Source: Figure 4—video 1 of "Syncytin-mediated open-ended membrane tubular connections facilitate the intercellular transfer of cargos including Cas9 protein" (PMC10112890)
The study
The authors grow human donor and acceptor cells together and ask whether, and by what route, proteins and other cytoplasmic cargo pass from one cell to another. They compare extracellular vesicles with direct cell-cell contact.

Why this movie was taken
It is live confocal imaging of a mixed culture, so that contacts between the two cell types can be watched directly. Donors are HEK293T cells stably expressing SBP-Cas9-GFP with its guide RNA (green) and Myc-streptavidin-CD63-mCherry (red, a tetraspanin enriched in endosomes and exosomes). SBP binds streptavidin, so Cas9 can be tethered to CD63. Acceptors are wild-type MDA-MB-231 breast cancer cells, which carry neither fusion protein. Purple is the CF640R wheat germ agglutinin conjugate; it labels both cell types and is used mainly to mark the surface and endolysosomes of the MDA-MB-231 cells. Single merged panel, no drug or knockdown. The methods give one image every 2 min for several hours; no clock is printed. Scale bar 10 µm.

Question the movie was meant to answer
What contacts do donor and acceptor cells make over time, and what happens to the donor's green and red labels at them?

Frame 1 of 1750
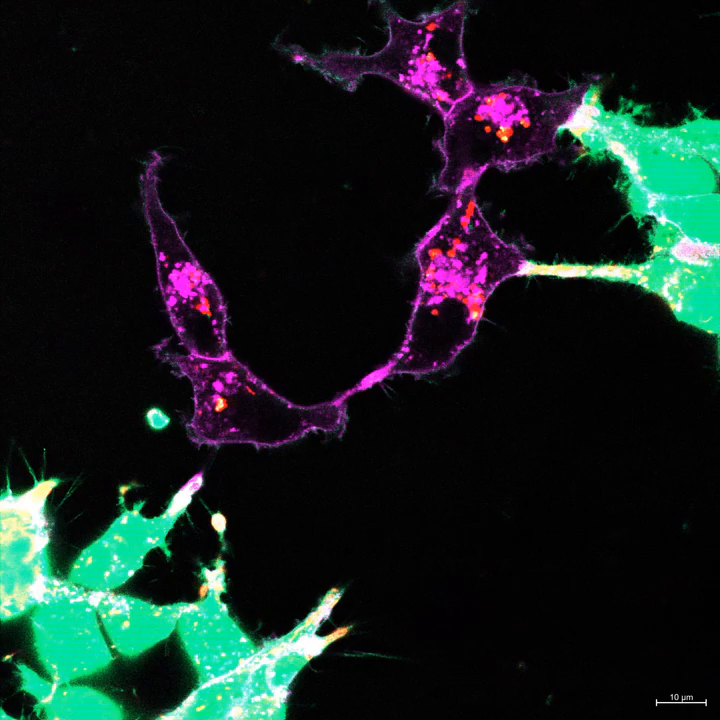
Two human cell types share this dish: HEK293T donors making Cas9-GFP and CD63-mCherry, and MDA-MB-231 acceptors that make neither. CD63 is a membrane protein that normally cycles between the plasma membrane, late endosomes and lysosomes, and leaves cells on exosomes. Cas9 is soluble, but SBP-streptavidin binding can hold it on CD63 membranes. Cargo could therefore reach acceptors in vesicles that are endocytosed, or through direct contact, where cytosol mixes only if the two plasma membranes fuse.

Contact is already established. One donor reaches an acceptor through a straight process roughly 25 µm long and a few µm wide, far thicker than the filopodia fringing the donors, and loaded with both Cas9-GFP and CD63-mCherry. Another donor abuts an acceptor broadly, and a third points a WGA-rich tip at the lowest acceptor, with only a faint link between them. Whether any junction is open cannot be judged here.

Acceptors already hold CD63-mCherry puncta among their perinuclear WGA-labelled endolysosomes, a few with Cas9-GFP too. Since they cannot make these proteins, the puncta probably entered earlier by endocytosis of vesicles or donor membrane. Their cytosol remains dark for Cas9-GFP, so captured cargo appears confined to endolysosomes, with no detectable cytoplasmic mixing yet.

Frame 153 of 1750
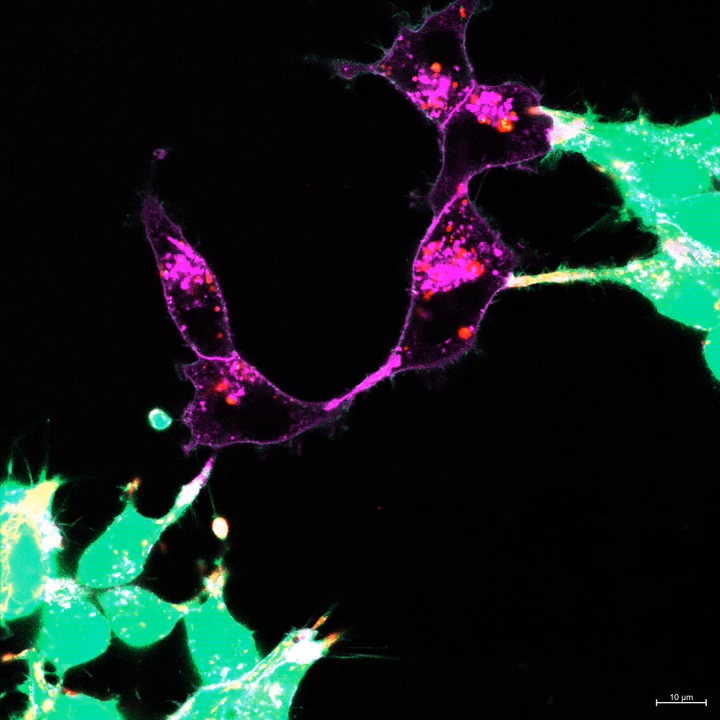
The donors are keeping and extending their contacts while the acceptors shuttle captured material, still with no sign of open cytoplasm. The long process stays attached as its acceptor shifts, so the junction is adhesive and durable. CD63-mCherry repeatedly gathers at its tip, and compact CD63-mCherry bodies appear just inside the acceptor there. This would fit local uptake of donor membrane, though no single body can be followed across. The upper donor also pushes a narrow, CD63-rich finger along its acceptor's edge, and the lower donor's WGA-rich tip nearly closes its gap.

Inside the middle acceptor, a body about 2.5 µm across moves away from the perinuclear cluster. Its Cas9-GFP core stays bright at first, drops abruptly between two successive images, then partly returns before dimming again, while CD63-mCherry remains; the lowest acceptor's mixed punctum also dims. Acidic endolysosomes quench and degrade GFP faster than mCherry, but proteolysis would not reverse, so a small core turning or drifting through the focal plane is the likelier cause. Acceptor cytosol remains dark for Cas9-GFP: lasting contact alone has not produced detectable mixing.

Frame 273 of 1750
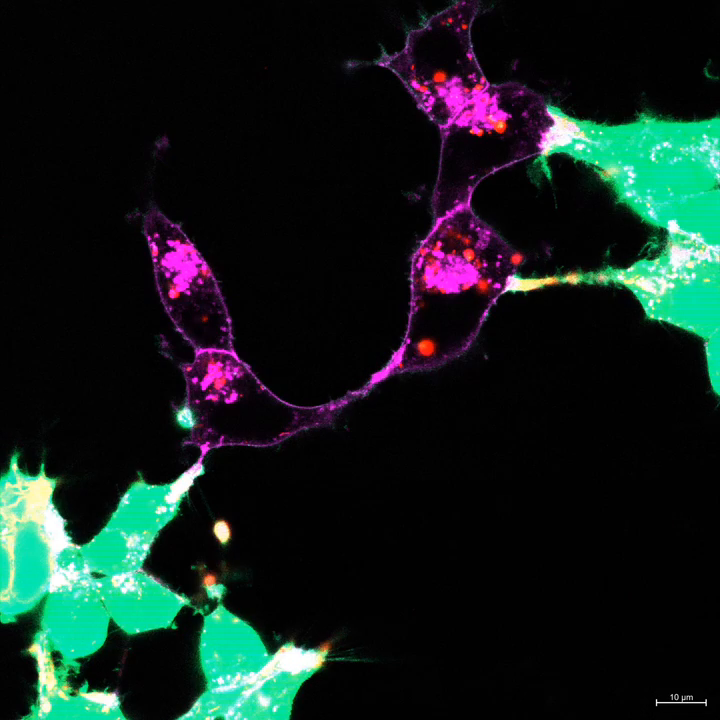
The lowest acceptor now engages donor material in two ways. The donor's WGA-rich tip closes its remaining gap, and the acceptor's surface is drawn into a small cone there, so the junction is probably adhesive and under tension. A separate Cas9-GFP-filled body about 4 µm across with a WGA rim, probably a donor fragment, also meets this acceptor's ruffling edge and ends up seated in a shallow indentation. That fits adhesion with early engulfment, but the body has not visibly entered or released its contents.

The long process persists while its middle thins and becomes beaded, with CD63-mCherry unevenly distributed. A CD63-mCherry body lies at the acceptor's edge beside the tip, but its origin cannot be traced.

The middle acceptor's large body repeatedly shows a bright Cas9-GFP core again, then ends looking mostly CD63-mCherry-positive, so its cargo is retained rather than steadily lost. It runs about 10 µm across the cell within roughly 4 min, probably along microtubules, and during the run a Cas9-GFP spot appears beside it; this could be the moving body displaced between channel exposures, or a separate companion. Acceptor cytosol still shows no diffuse Cas9-GFP, so closer contact and possible uptake have not produced detectable cytoplasmic mixing.

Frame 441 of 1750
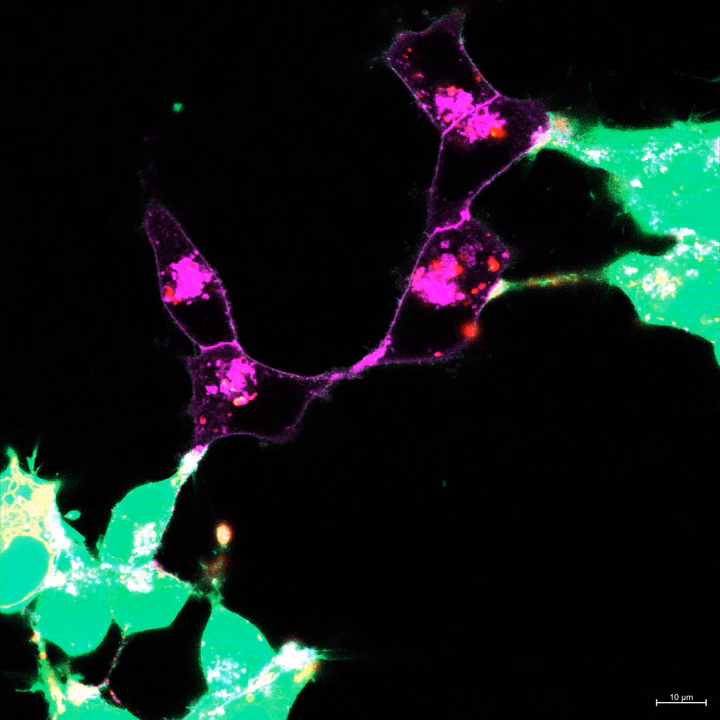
The lowest acceptor loses the donor fragment docked at its edge, and its fate is unresolved. The Cas9-GFP-filled fragment blurs and is gone within one 2 min step, and a smaller mixed CD63-mCherry/Cas9-GFP body then lies just inside the margin nearby. That body is weak evidence of engulfment: a similar mixed body was already among the perinuclear WGA-labelled endolysosomes while the fragment was still docked, and it probably moved out to the margin and back. No Cas9-GFP-filled body of the fragment's size appears inside the acceptor. Detachment or lifting out of the plane is therefore at least as likely as uptake. No diffuse Cas9-GFP release accompanies the loss.

The same acceptor's junction with the donor tip broadens into a short, WGA-rich bridge, which suggests stronger adhesion. The long process also remains attached, ending in a widened foot on the middle acceptor. Its middle fades and then becomes continuous again, so the earlier thinning may partly have been focus.

In that acceptor, the large CD63-mCherry body travels across the cell to its edge, but does not visibly leave, and its Cas9-GFP core flashes back there. Acceptor cytosol still shows no diffuse Cas9-GFP, so broader contact has not yet delivered detectable soluble cargo.

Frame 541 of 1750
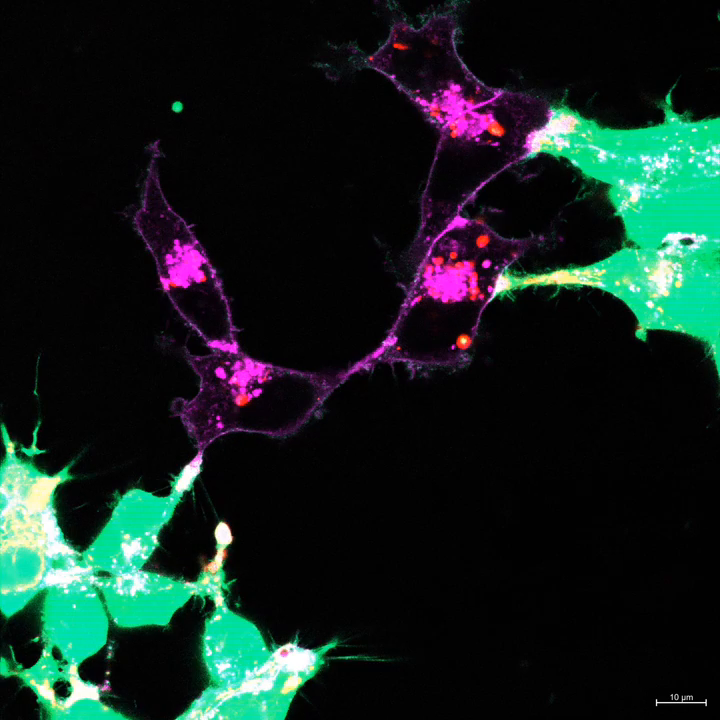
The donor's long process holds its attachment to the middle acceptor and comes to look thicker, filled with Cas9-GFP and CD63-mCherry and fringed with filopodia. Donor cytoplasm and membranes may be flowing into it. However, filopodia and ruffles sharpen on cells of both types at the same time, so a focal plane nearer the substrate probably explains part of this, and I would not call it real widening. The upper donor's contact also looks broader and richer in WGA and CD63-mCherry, while the middle acceptor puts out a ruffling protrusion beside the process.

The CD63-mCherry body stays at that acceptor's edge, finishing just inside it, and again resolves into a Cas9-GFP-bright core with a CD63-mCherry rim. Captured Cas9-GFP therefore persists inside a compartment, and its visibility varies from image to image.

The lowest acceptor's bridge narrows on its side but holds. Acceptor cytosol remains dark for Cas9-GFP, so none of these contacts shows detectable mixing.

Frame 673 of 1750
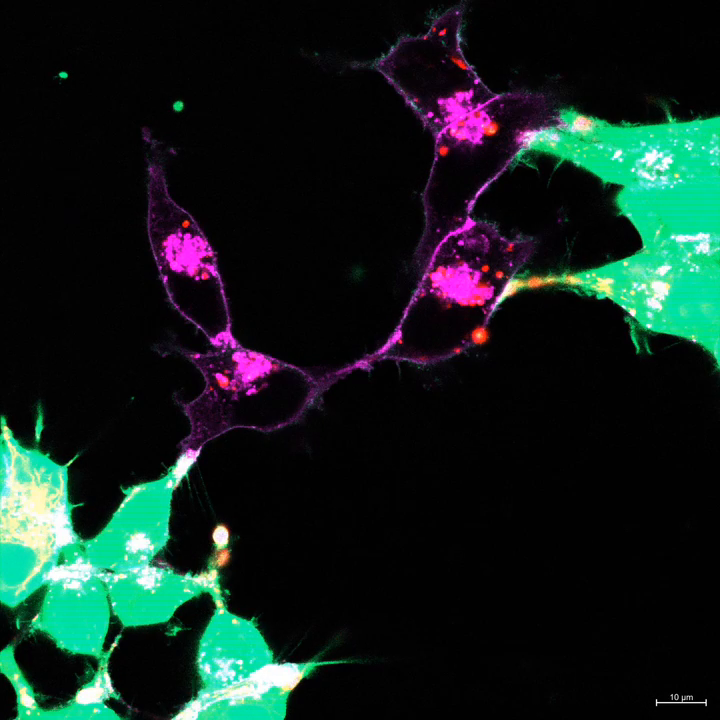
The donor's long process keeps its grip on the middle acceptor. It fades almost completely and then returns in the same place with CD63-mCherry bodies along it. Filopodia and the donors' separate bulb-tipped process dim and recover in step, so focus drift explains the gap better than breakage and regrowth, and supports my doubt about the earlier thickening.

The upper donor's contact remodels: its broad CD63- and WGA-rich front becomes a narrower tip, leaving a CD63-mCherry patch set back from it. The lowest acceptor's bridge holds and ends broader on the acceptor side.

Acceptors keep moving captured material. In the lowest one, a mixed CD63-mCherry/Cas9-GFP body shifts toward one side of the perinuclear endolysosomes, probably by microtubule transport. The acceptor with no visible donor contact also holds CD63-mCherry puncta, so vesicle uptake or an earlier contact may have supplied it. Acceptor cytosol remains dark for Cas9-GFP, again giving no sign of an open junction.

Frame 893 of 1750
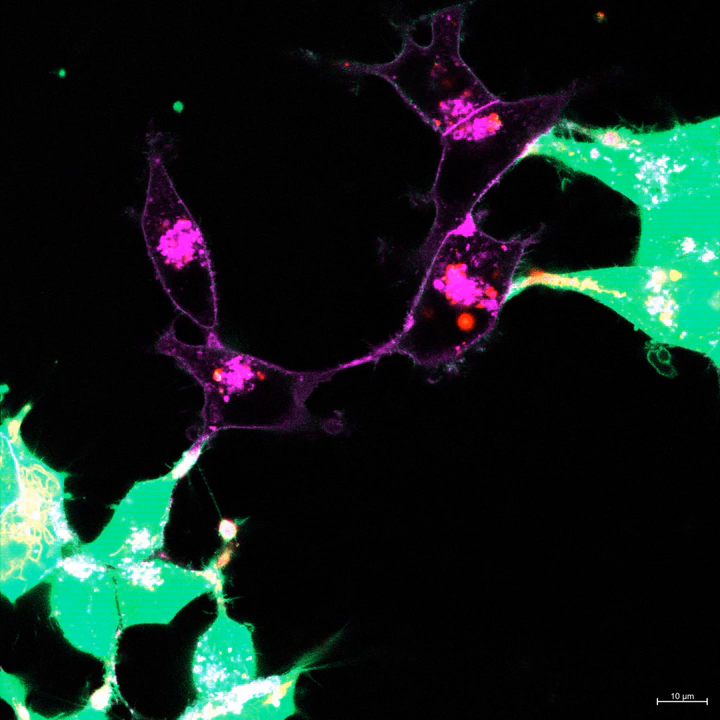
The acceptors are still routing captured material inward while their junctions carry load. In the middle acceptor, the large CD63-mCherry body stays at the cell edge for most of this interval, then moves in to lie beside the perinuclear endolysosomes. Its earlier trip to the edge was therefore not a step toward release. The lowest acceptor's mixed body makes a similar excursion, out toward the donor contact and back to the cluster, where it ends as a CD63-mCherry rim around a Cas9-GFP-bright core. Such reversals suit bidirectional microtubule transport, probably dynein and kinesin pulling on late endosomes.

The lowest acceptor draws back its margin near the donor, and the bridge stretches into a narrower strand without breaking, supporting an adhesive junction under tension. The long process dims at its tip, then recovers; its donor end finally looks broader, perhaps because the donor body is spreading along it. Acceptor cytosol remains dark for Cas9-GFP, so neither junction shows detectable opening.

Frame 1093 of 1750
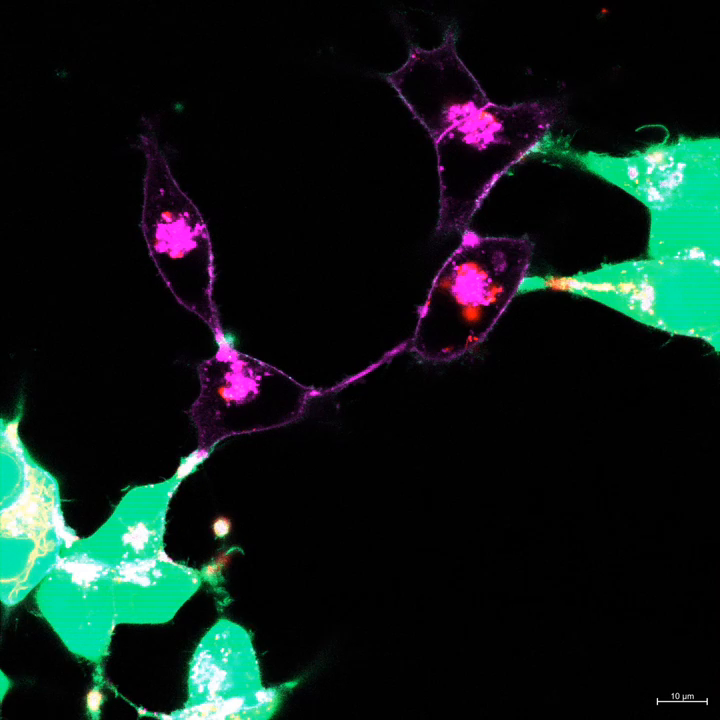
The middle acceptor is tubulating the compartments that hold donor CD63. Near the donor's process, CD63-mCherry stretches from the perinuclear endolysosomes into thin tubules, then into a string of bodies reaching toward the margin by the contact, and largely draws back. The large body, now abutting the cluster, does the same on its other side: it becomes drop-shaped and draws out a beaded CD63-mCherry tubule toward the margin away from this donor, leaving smaller bodies along that path. This probably buds membrane off the large compartment and shows that it remains an active late endosome or lysosome. In COS-7 cells such organelles project tubules toward the periphery along microtubules, and the lysosomal kinesin StARD9 is required (PMC10203878), so a motor pull is the likely cause here. Donor membrane arriving from the contact could explain the first tubules, but not those on the far side.

The long process ends in a Cas9-GFP-filled tip that stops sharply at this acceptor's edge, so the tip has cargo to give but no detectable diffuse Cas9-GFP crosses. The upper donor's front splits into fine strands, then looks sparse, partly through focus. The lowest acceptor's bridge shortens and stays attached. A hazy Cas9-GFP patch comes and goes where this acceptor meets its neighbour, probably a donor fragment lying at another height.

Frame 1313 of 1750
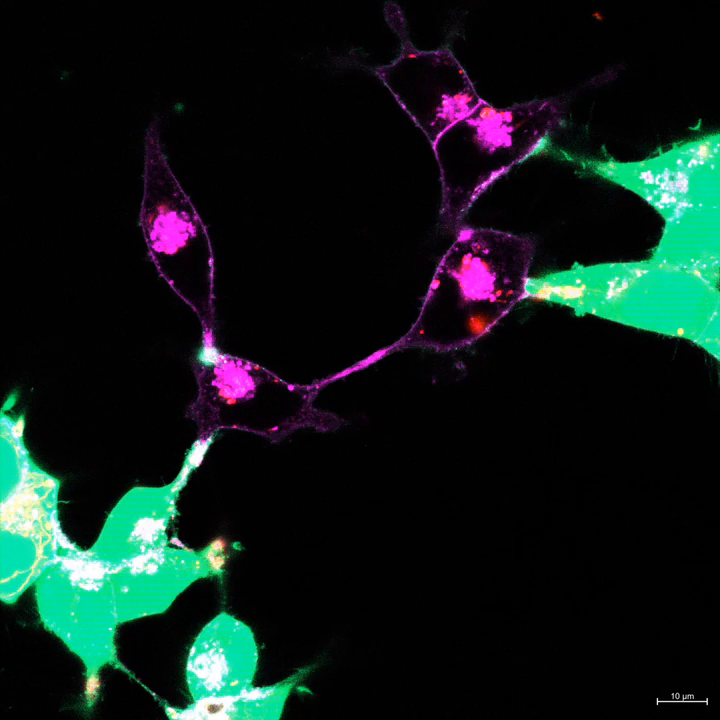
The donor behind the long process is moving its cell body up to the middle acceptor while keeping its grip. The stalk shortens and broadens into a cone, and CD63-mCherry bodies now lie just behind the contact, supporting my earlier guess that the body was spreading along it. The acceptor's edge is drawn into a small WGA-rich point there, as expected if adhesion transmits pull. The upper donor's front thickens around a CD63-rich tip, then thins again. The lowest acceptor's margin draws back while ruffling elsewhere, and the donor side of their bridge lengthens. Beside it, the bulb-tipped donor process shortens until the bulb sits against the donors, yet a thin Cas9-GFP filament still runs from it to the bridge.

In the middle acceptor, the large CD63-mCherry body separates from the perinuclear endolysosomes again, so its docking there was not lasting fusion, and its Cas9-GFP core reappears as it sharpens into focus. In the upper pair, the endolysosomes resolve into two clusters either side of the shared border, each with CD63-mCherry puncta.

The Cas9-GFP patch between the lowest acceptor and its neighbour sharpens and stays confined, supporting a trapped fragment. Acceptor cytosol remains dark for Cas9-GFP, even beside the broadened contact.

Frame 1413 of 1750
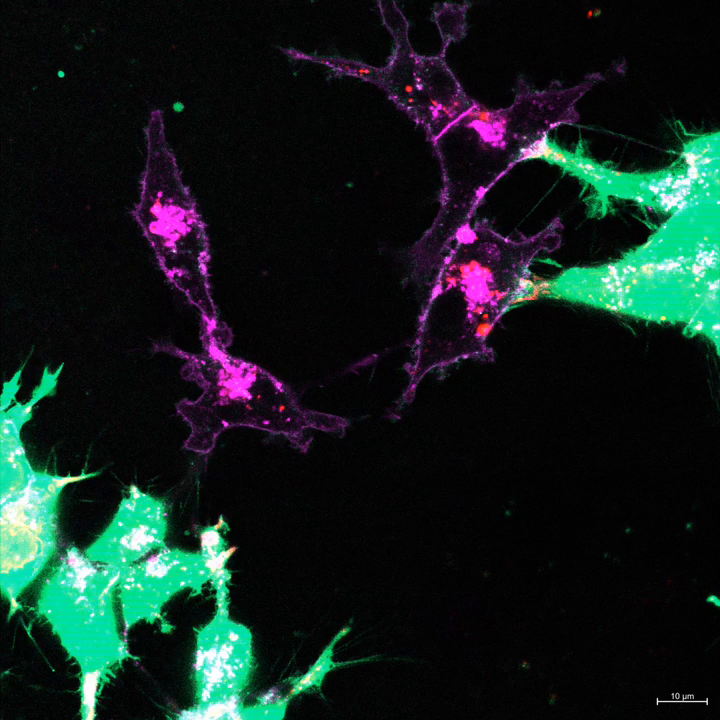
The upper donor re-engages its acceptor: its sparse front fills into a continuous Cas9-GFP-containing process reaching the acceptor's edge, with CD63-mCherry along it by the end. The middle acceptor's contact remodels into several CD63-rich prongs while holding. At the end, ruffles and filopodia sharpen on every cell at once, so a plane nearer the substrate probably exaggerates this branching. The same shift could hide the lowest acceptor's bridge, which was already thinning and is now barely visible; I cannot call it broken.

The outermost upper acceptor spreads its endolysosomes. Its compact cluster loosens before the focus shift, and CD63-mCherry puncta end up toward its protrusion, probably through kinesin-driven transport. In the middle acceptor, the large body settles near the edge and again shows a Cas9-GFP core, so enclosed cargo persists.

The trapped Cas9-GFP patch fades gradually, through uptake, loss or height change. Acceptor cytosol shows no clear diffuse Cas9-GFP, so renewed contact has not produced detectable mixing.

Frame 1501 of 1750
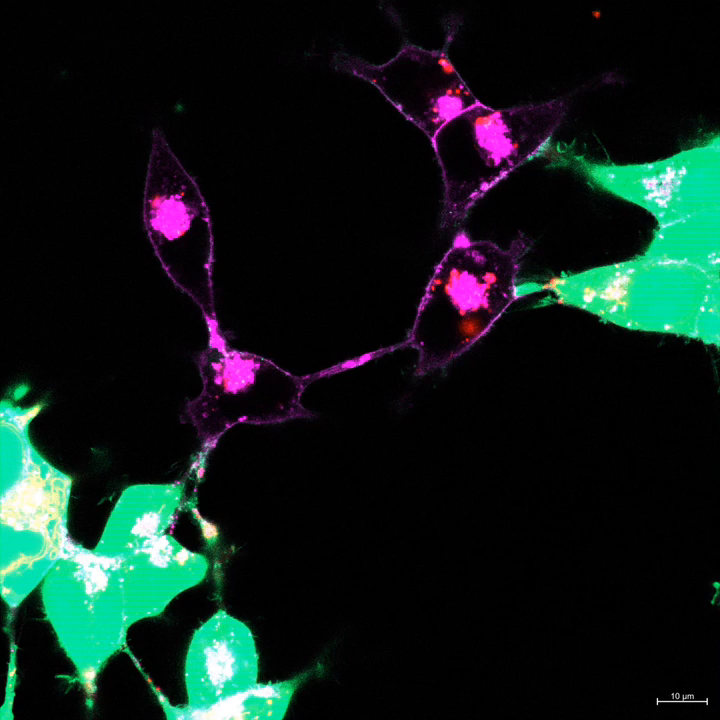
The donor contacting the middle acceptor probably spreads a broad, Cas9-GFP-filled foot under or over the acceptor's edge. The patch was absent from a similar substrate-level view earlier. Behind it, the donor's connection narrows to a CD63-mCherry-streaked neck. Local entry of Cas9-GFP is an alternative, but soluble protein should spread through the cytosol within seconds, whereas this patch stays on the contact side for several minutes and the far side of the acceptor is no brighter than empty dish. It then shrinks from view as focus rises, so its fate is uncertain. A slender Cas9-GFP-filled tube still reaches the acceptor's edge, with CD63-mCherry at its base.

The lowest acceptor's bridge reappears in higher planes, so its near-disappearance was focus, not breakage. It is now thin and forked: one arm runs to its original donor and a CD63- and WGA-beaded strand joins it to the bulb-tipped process. A WGA-rich strand joining this acceptor to the middle one also returns with focus; both are probably suspended above the substrate.

The middle acceptor's large body keeps its Cas9-GFP core until it blurs, which fits focus rather than degradation. Acceptor cytosol finally remains dark for Cas9-GFP, so even this intimate contact shows no lasting, cell-wide mixing.

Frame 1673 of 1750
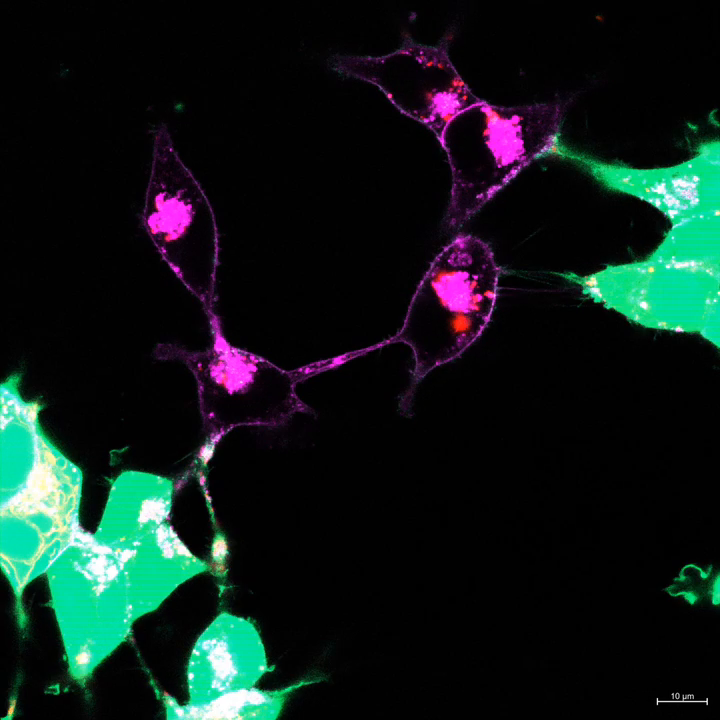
The donor is pulling back from the middle acceptor, turning their long-lived junction into thin tethers. Its Cas9-GFP-filled tube first splits into several prongs, then these thin to fine strands as the donor front withdraws and the acceptor's margin retreats, about doubling the gap to roughly 17 µm. Cas9-GFP-filled swellings on the strands shift toward the donor as the prongs thin, so its cytoplasm probably drains back into the cell, and at least one remaining strand carries WGA with little Cas9-GFP. The strands resemble retraction fibres, still adherent after most cytoplasm has left. No Cas9-GFP patch remains at the acceptor's edge, which favours my earlier reading of the foot as donor cytoplasm rather than delivered cargo. The acceptor keeps its large CD63-mCherry body, now against the perinuclear endolysosomes, whose Cas9-GFP core comes and goes, probably with focus.

Meanwhile, the link between the bulb-tipped donor process and the lowest acceptor strengthens: the strand, studded with CD63-mCherry bodies, lengthens and ends in a bright mixed body at the acceptor's tip, while the acceptor's older bridge to its first donor is only a faint haze. The bulb shifts away as the strand lengthens, suggesting tension. A thin filament from the bulb to this junction was visible before, so the connection is reinforced rather than new.

Acceptor cytosol remains dark for Cas9-GFP, so prolonged contact and retraction left no detectable soluble cargo.

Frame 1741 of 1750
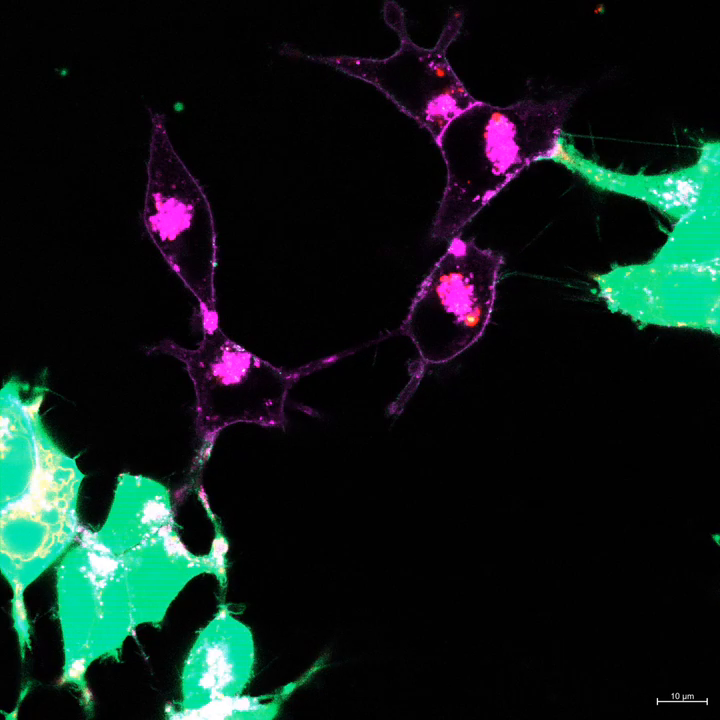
The donors are reinforcing some contacts while others remain only tethers. The lower donor broadens its corner into a Cas9-GFP-filled arm that meets the CD63-rich bulb, so bulb, donor and acceptor strand now form one branched contact. The bright mixed body at the lowest acceptor's tip disperses into fainter material along a mixed, WGA-rich tail. This could be redistribution along the strand, uptake or a height change; no body can be followed into the acceptor. The upper donor's process also fills in, with CD63-mCherry at its tip, although sharper filopodia and the dimming acceptor-acceptor bridge suggest a lower focal plane exaggerates this.

The middle acceptor keeps only fine strands to its donor, and their gap widens further, to about 20 µm. Its large CD63-mCherry body stays against the perinuclear endolysosomes and shows a bright Cas9-GFP core again, so captured Cas9-GFP still persists in a compartment without visible release. Acceptor cytosol stays dark for Cas9-GFP even beside the reinforced contacts: neither contact nor captured cargo has produced detectable cytoplasmic delivery.

